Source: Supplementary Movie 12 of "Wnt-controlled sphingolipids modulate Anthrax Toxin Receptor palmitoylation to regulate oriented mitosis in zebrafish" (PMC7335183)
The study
The authors combine lipid analysis, gene knock-down and live imaging to study how Wnt signalling and membrane lipids relate to the orientation of mitosis in epiblast cells of the zebrafish gastrula.

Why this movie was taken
It belongs to the spindle-tracking experiments. Embryos were injected with RNA for GFP-doublecortin (green, a microtubule label showing the mitotic spindle) in one cell at the eight-cell stage, so only some cells express it. Live epiblast cells were filmed by confocal microscopy with the animal pole up, so the animal-vegetal axis is vertical; centrosome positions were measured over time. This embryo is most likely a wnt5b morpholino knock-down without added sphinganine; the movie's own caption gives no condition, so a related condition (such as with sphinganine) cannot be excluded. Single panel, 30 frames; frame interval and scale are not stated, and no clock or scale bar is visible in the two frames seen.

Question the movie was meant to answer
How does the orientation of the mitotic spindle behave over time relative to the embryo's animal-vegetal axis?

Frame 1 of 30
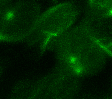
The epiblast is the outer cell sheet of the zebrafish gastrula, and its cells keep dividing while the embryo reshapes. Centrosomes nucleate microtubules that build the spindle, and in other work dynein at the cortex pulls on astral microtubules to turn it. The cleavage plane forms across the spindle, so spindle angle decides where the daughters lie. Earlier studies found that gastrula epiblast divisions tend to align with the animal-vegetal axis, through non-canonical Wnt/planar polarity signals and cell shape. This embryo probably lacks much of its Wnt5b, so the test is whether a spindle still finds and holds that axis.

One cell appears to be entering mitosis: GFP-doublecortin marks two bright foci close together, with weaker signal between them, as expected for separating centrosomes or a short, early spindle. Chromosomes are unlabelled, so the exact stage is a guess. The line joining the foci already tilts roughly 30° from the animal-vegetal axis, but one frame cannot say whether it is turning or settled.

The animal-side neighbour carries a focus about as bright, and its rim brightens again where the view cuts the cell, so it could be in interphase or already have two separated centrosomes. Straight and V-shaped microtubule bundles could be interphase arrays or bridges left from earlier divisions, which can join zebrafish epiblast cells for hours (PMC3102083). Dark areas are probably cells that did not inherit the RNA, since labelling is mosaic.

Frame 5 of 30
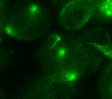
The epiblast cell is separating its centrosomes, the step that sets up the two spindle poles. The foci move apart steadily to a little over twice their starting distance, slowing by frame 5, with little microtubule signal left between them. That fits prophase centrosomes moving around an intact nucleus, so the "short spindle" I suggested earlier is less likely. In other cells kinesin-5 sliding and nuclear-envelope dynein drive this separation. Both foci also brighten and broaden, especially the vegetal one, probably because maturing centrosomes nucleate more microtubules.

The centrosome axis holds near 27° from animal-vegetal, then ends near 22°. So the pair mostly separates along the tilt it already had, and so small a turn is not yet evidence of active alignment.

The animal-side neighbour is probably ahead of it. Its second focus comes fully into view from frame 2 and the pair is already far apart, opening by about another third to an axis near 50°, as in later prophase. In another labelled cell toward the animal pole, a single focus at the edge of the view grows into a broad, very bright microtubule mass by frame 5, perhaps a spindle assembling. The V-shaped bundle shortens slightly, perhaps an old midbody or interphase array disassembling, or leaving the focal plane.

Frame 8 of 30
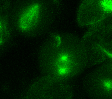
The epiblast cell is probably passing from prophase into prometaphase. Its centrosomes draw back together, halving their separation, while hazy microtubule signal fills the gap between them by frame 8. This suggests the nuclear envelope has broken down, letting microtubules reach the chromosomes and pull the poles into a short early spindle, although tilting out of the focal plane would also shorten the pair.

The axis now turns steadily, from about 23° through the animal-vegetal line to about 7° beyond it. Unlike the earlier small change, this is real rotation. It could be dynein pulling on asters or uneven pole movement during assembly; crossing the axis does not show that the spindle can hold it.

The animal-side neighbour is slightly ahead: microtubules fill the space between its dimming poles by frame 7, and its finished spindle turns from roughly 50° to 30°. The V-shaped bundle persists as a small hook, so simple disassembly is less likely.

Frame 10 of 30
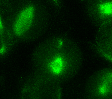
The epiblast cell is now assembling a compact prometaphase spindle. In other cells, once the nuclear envelope is gone, microtubules multiply around the chromosomes and motors focus them at the poles. Here GFP-doublecortin fills the gap between the poles by frame 9, and by frame 10 the two foci merge into one dense, short mass with a slightly dimmer centre, perhaps chromosomes excluding microtubules. This strengthens the case for envelope breakdown, though some tilt out of the focal plane could still contribute.

The rapid turning has mostly stopped. The spindle stays roughly 10-15° past the animal-vegetal line, but with the poles merged and a bulge on one side, its angle is uncertain, so whether it has settled is still open.

The animal-side neighbour holds its broad, filled spindle near 30° with no anaphase gap, probably metaphase. The hook inside the dividing cell's edge is drawn out into a short strand at frame 9 and is a spot again at frame 10. Such back-and-forth suggests a persistent bridge or midbody remnant tilting through the focal plane better than steady disassembly.

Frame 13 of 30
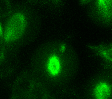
The epiblast cell has completed a compact bipolar spindle and is probably in late prometaphase or metaphase. The irregular bulge disappears by frame 12, and the microtubule mass becomes a smooth, slightly longer oval around a persistent dim centre. Congressing chromosomes would exclude microtubules there, but they are unlabelled. There is no sign of anaphase.

The spindle now rocks around the animal-vegetal axis. It lies close to the axis in frame 11, tilts back past it by roughly 10-15° in frame 12, and ends within a few degrees by frame 13. Opposing cortical pulls on astral microtubules could cause such swings, though the rounded poles make single-frame angles imprecise. Finding the axis is not yet the same as holding it.

The vegetal neighbour fills the space between its poles at frame 11 and compacts, so it is probably also assembling a spindle. The animal-side neighbour is still undivided, but its spindle is broader and dimmer by frame 13, perhaps nearing anaphase or moving in depth. The small spot persists without further shrinkage, which favours a stable midbody remnant over continuing disassembly.

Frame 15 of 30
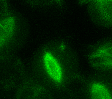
The epiblast cell's spindle is lengthening and swinging away from the animal-vegetal axis, so the near alignment at frame 13 did not hold. It turns steadily, from within a few degrees of the axis through about 19° to about 26°, the largest tilt since it became bipolar. Uneven cortical pulling on astral microtubules could drive this, and weak polarity cues after Wnt5b loss would fit, but one cell cannot show that.

The spindle also becomes about 60% longer, with more tapered poles and dimmer microtubule signal. Motor-driven pole separation could stretch it, or it could be levelling into the focal plane. The second option would make my earlier angles for the compact spindle less reliable. No cleared midzone or furrow is visible, so metaphase remains more likely than anaphase.

The vegetal neighbour's rounded mass becomes an oblique oval, supporting spindle assembly there. The animal-side neighbour keeps dimming and is partly cut off by the edge of the view, so its stage is unclear. A nearby cell shows a fan of microtubule bundles, probably an interphase array. The small midbody-like spot persists.

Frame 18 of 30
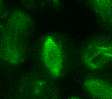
The epiblast cell's spindle swings back toward the animal-vegetal axis, so the tilt at frame 15 was one side of an oscillation rather than a new resting angle. It peaks near 27° at frame 16, then returns through about 21° to about 13°. Alternating dominance of cortical dynein pulling on the two sets of astral microtubules could produce this. Control spindles in the frog gastrula epithelium also rotate within the tissue plane throughout metaphase (PMC3332010), so rocking alone does not point to lost Wnt5b.

The spindle lengthens by about a quarter from frame 15 and also broadens, with pointed poles and a dimmer middle. Stretching alone should narrow it, so added microtubules or a more central optical section probably contributes. With no cleared midzone or furrow, late metaphase remains likeliest.

The animal-side neighbour divides first: by frames 17-18 its microtubule array stretches well beyond the earlier spindle, fades in the middle, and lies in an elongated cell with a slight waist, so it is probably in anaphase and starting to furrow. A nearby cell's fan resolves into bundles curving around a dark oval, probably its nucleus, supporting interphase. The midbody-like spot fades out, through disassembly or loss of focus.

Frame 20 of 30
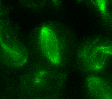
The epiblast cell's spindle turns away from the animal-vegetal axis again, so the approach at frame 18 was another swing rather than a final alignment. It reaches about 8-9° from the axis at frame 19, then tilts to about 19° by frame 20, still short of the earlier 27° peak and on the same side. Unequal cortical pulling on the two asters could explain this, perhaps with weak directional cues if Wnt5b is depleted.

Spindle growth has paused: pole-to-pole length dips at frame 19 and is back to its frame-18 value by frame 20, while both poles become blunter. That could be pole broadening late in metaphase or a changed optical section; without a cleared midzone or furrow, anaphase is not evident.

The spindle also shifts toward the animal pole by more than a quarter of its length. A cell just vegetal to it moves similarly, so tissue movement probably contributes as well as spindle positioning. That cell keeps two close foci joined by weaker microtubule signal, much like the tracked cell at the start, so it is probably beginning to separate its centrosomes.

The animal-side neighbour is now in cytokinesis: its broad anaphase array gathers into one narrow central bundle that fans out inside the near daughter, as when a furrow compresses the central spindle.

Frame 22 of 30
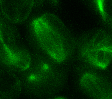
The epiblast cell is probably entering anaphase, with its spindle still turning away from the animal-vegetal axis. The tilt grows from just under 20° to a little over 30°, beyond the earlier 27° peak, while pole-to-pole length increases by nearly a third. The poles broaden and the microtubule signal thins through the middle, as expected if motors push overlapping microtubules apart and cortical dynein pulls on the asters. Chromosomes are unlabelled and no furrow is visible, so late metaphase stretching or a changed optical section remains possible. If this is anaphase, the cell is starting to divide off-axis, and this swing may set the daughters' positions.

The cell just vegetal to it is separating its centrosomes. A curved link between its foci disappears as they move about twice as far apart, which supports prophase centrosomes moving around a nucleus. Their axis also turns farther from animal-vegetal, from roughly 30-35° to 50°.

The animal-side neighbour's central bundle narrows further, toward a thin bridge between its daughters.

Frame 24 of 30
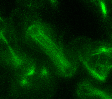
The epiblast cell is now in anaphase, and its spindle lengthens along a strongly off-axis line. Tilt rises from just over 30° to about 38° by frame 23, then barely changes at about 40°, while pole-to-pole length keeps growing, by about a quarter overall. Rotation therefore slows while elongation continues. The middle narrows into parallel microtubule bundles, fitting a central spindle whose overlapping microtubules slide apart. Dim pockets capped by faint rims appear at both ends, probably separated chromosomes lying near the asters. No furrow is visible, so division at this angle is likely but not yet shown.

The animal-side neighbour, whose near daughter now lies beside this cell, has probably reached telophase: its daughters are joined by a thin strand with a small gap, like a midbody. Its curved cap brightens, perhaps astral microtubules at that daughter's centrosome. The vegetal neighbour follows, its broad spindle giving way to a narrower central bundle by frame 23.

The centrosomes of the prophase cell separate by another third and turn to about 65°, supporting prophase; the third focus between them appears to be the telophase neighbour's cap.

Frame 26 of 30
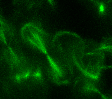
The epiblast cell is now in cytokinesis, so it is dividing off the animal-vegetal axis. Its central spindle, a broad parallel bundle at frame 24, gains a waist by frame 25 and is pinched into two opposed cones by frame 26. Membrane is unlabelled, but an actomyosin furrow gathering the midzone microtubules best explains this. The small dim gap at the waist could be the early midbody, where dense overlap proteins often exclude microtubule labels.

The axis swings back modestly, from nearly 40° to about 33°, while the cell's microtubule array lengthens by roughly 15%. The furrow has largely fixed the division plane, so this late turn may reflect daughters shifting together rather than spindle alignment. The animal-side rim becomes a loop around a dim pocket, probably astral microtubules around separated chromosomes.

The vegetal neighbour, whose central bundle formed a few frames ago, thins to a strand and is probably in telophase. The prophase centrosomes turn to about 80°, with separation slightly reduced.

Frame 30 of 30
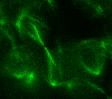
The dividing epiblast cell is now in late cytokinesis, with its daughters joined by a thinning microtubule bridge. The cones narrow while the small gap between them persists, strengthening the midbody reading. A compact focus appears beside the animal-side pocket at frame 27 and another at the vegetal daughter's far end by frame 29. These are probably centrosomes, with microtubules caging re-forming nuclei. They barely move farther apart, so anaphase-like elongation is over.

The line between them drifts from about 36° to 31°, and the bridge itself settles at 28-29°, probably because the daughters settle together. The sequence is thus oscillation near the axis, a swing away around anaphase onset, then division about 30° off-axis, close to the angle at which the centrosomes began. That fits weakened Wnt5b cues, but one cell without a control cannot establish it.

The neighbouring prophase pair draws together to roughly half its separation, unevenly, with haze between its foci, perhaps entering prometaphase nearly perpendicular to animal-vegetal; a merging third focus makes this uncertain. The cell that earlier showed a fan still has microtubules around a dark oval, consistent with an interphase nucleus.

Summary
Epiblast cells use centrosomes as spindle poles. In other cells, cortical dynein pulling on astral microtubules turns the spindle, and the furrow then cuts across its final axis. GFP-doublecortin shows one full division here. The centrosomes separate along a line about 22-30° from animal-vegetal (frames 1-5). They then draw together as microtubules fill the gap, probably at nuclear envelope breakdown, while the axis rotates about 7° past animal-vegetal (frames 5-8). A compact bipolar spindle forms by frame 12 and lies within a few degrees of animal-vegetal at frame 13. It then lengthens and rocks on its original side: about 27° at frame 16, 8-9° at frame 19 and nearly 20° at frame 20. Through probable anaphase onset and elongation it swings to about 40° (frames 20-24). By frame 26 the central spindle is pinched, and by frame 30 the daughters share a thin bridge about 30° off-axis. The animal-side neighbour runs ahead, with a spindle at frame 7, probable anaphase at frames 17-18 and a thin bridge by frame 24; the vegetal neighbour assembles a spindle at frames 10-13 and forms a central bundle at frame 23. Chromosomes and membranes are unlabelled, so stages are inferred.

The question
This movie answers the question partly. Within this cell, spindle orientation is clearly unstable: the axis crosses animal-vegetal (frames 5-8), comes close to it (frames 13 and 19), leaves each time (frames 14-16 and 20), and turns farthest off as it elongates (frames 21-24). Division follows at about 30° (frames 26-30), almost the starting angle, so there is little net rotation. So the spindle can reach the animal-vegetal axis but does not hold it. The study's supplement says wnt5b-morphant spindles fluctuate without directed episodes, and this fits. Rocking alone is weak evidence: control frog gastrula spindles rotate in the tissue plane throughout metaphase (PMC3332010), and in the study's Supplementary Movie 13, whose condition I could not confirm, a spindle also rocks by about 20-30°. That cell, however, first turns from nearly perpendicular to within a few degrees of the same image axis and divides about 15-20° off it. With one cell each, no cause can be given. Angles at frames 8-13, when the spindle was compact and perhaps tilted in depth, are least reliable.

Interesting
First, the spindle's largest late turn, about 30° (frames 19-24), begins before elongation and continues through it, ending on the side where the centrosomes began. In the frog epithelium rotation stops once anaphase begins (PMC3332010). Cell shape or lasting cortical cues could guide the turn, or a long spindle may be forced along the cell's long axis. The turn is clear; its timing against anaphase onset and the match with the starting angle are less so. Chromosome and membrane labelling, many cells, and dynein inhibition or astral ablation would test this.

Second, the centrosomes separate, then halve their distance before spindle assembly (frames 5-10). The animal-side neighbour's pair also draws in, by about a quarter (frames 4-6), and the Movie 13 cell shows a similar smaller approach, so this is probably normal. Inward forces may dominate once the nuclear envelope breaks down. I am moderately sure, since depth tilt could mimic it. Three-dimensional imaging with nuclear-envelope and chromosome markers would decide.

Third, at least three labelled neighbours are in mitosis within 30 frames, and a fourth, at the edge of the view, probably is too. As probable descendants of one injected blastomere, they may retain partial cell-cycle synchrony. Confidence is low in so small a field; lineage tracking and comparison with unrelated neighbours would test it.

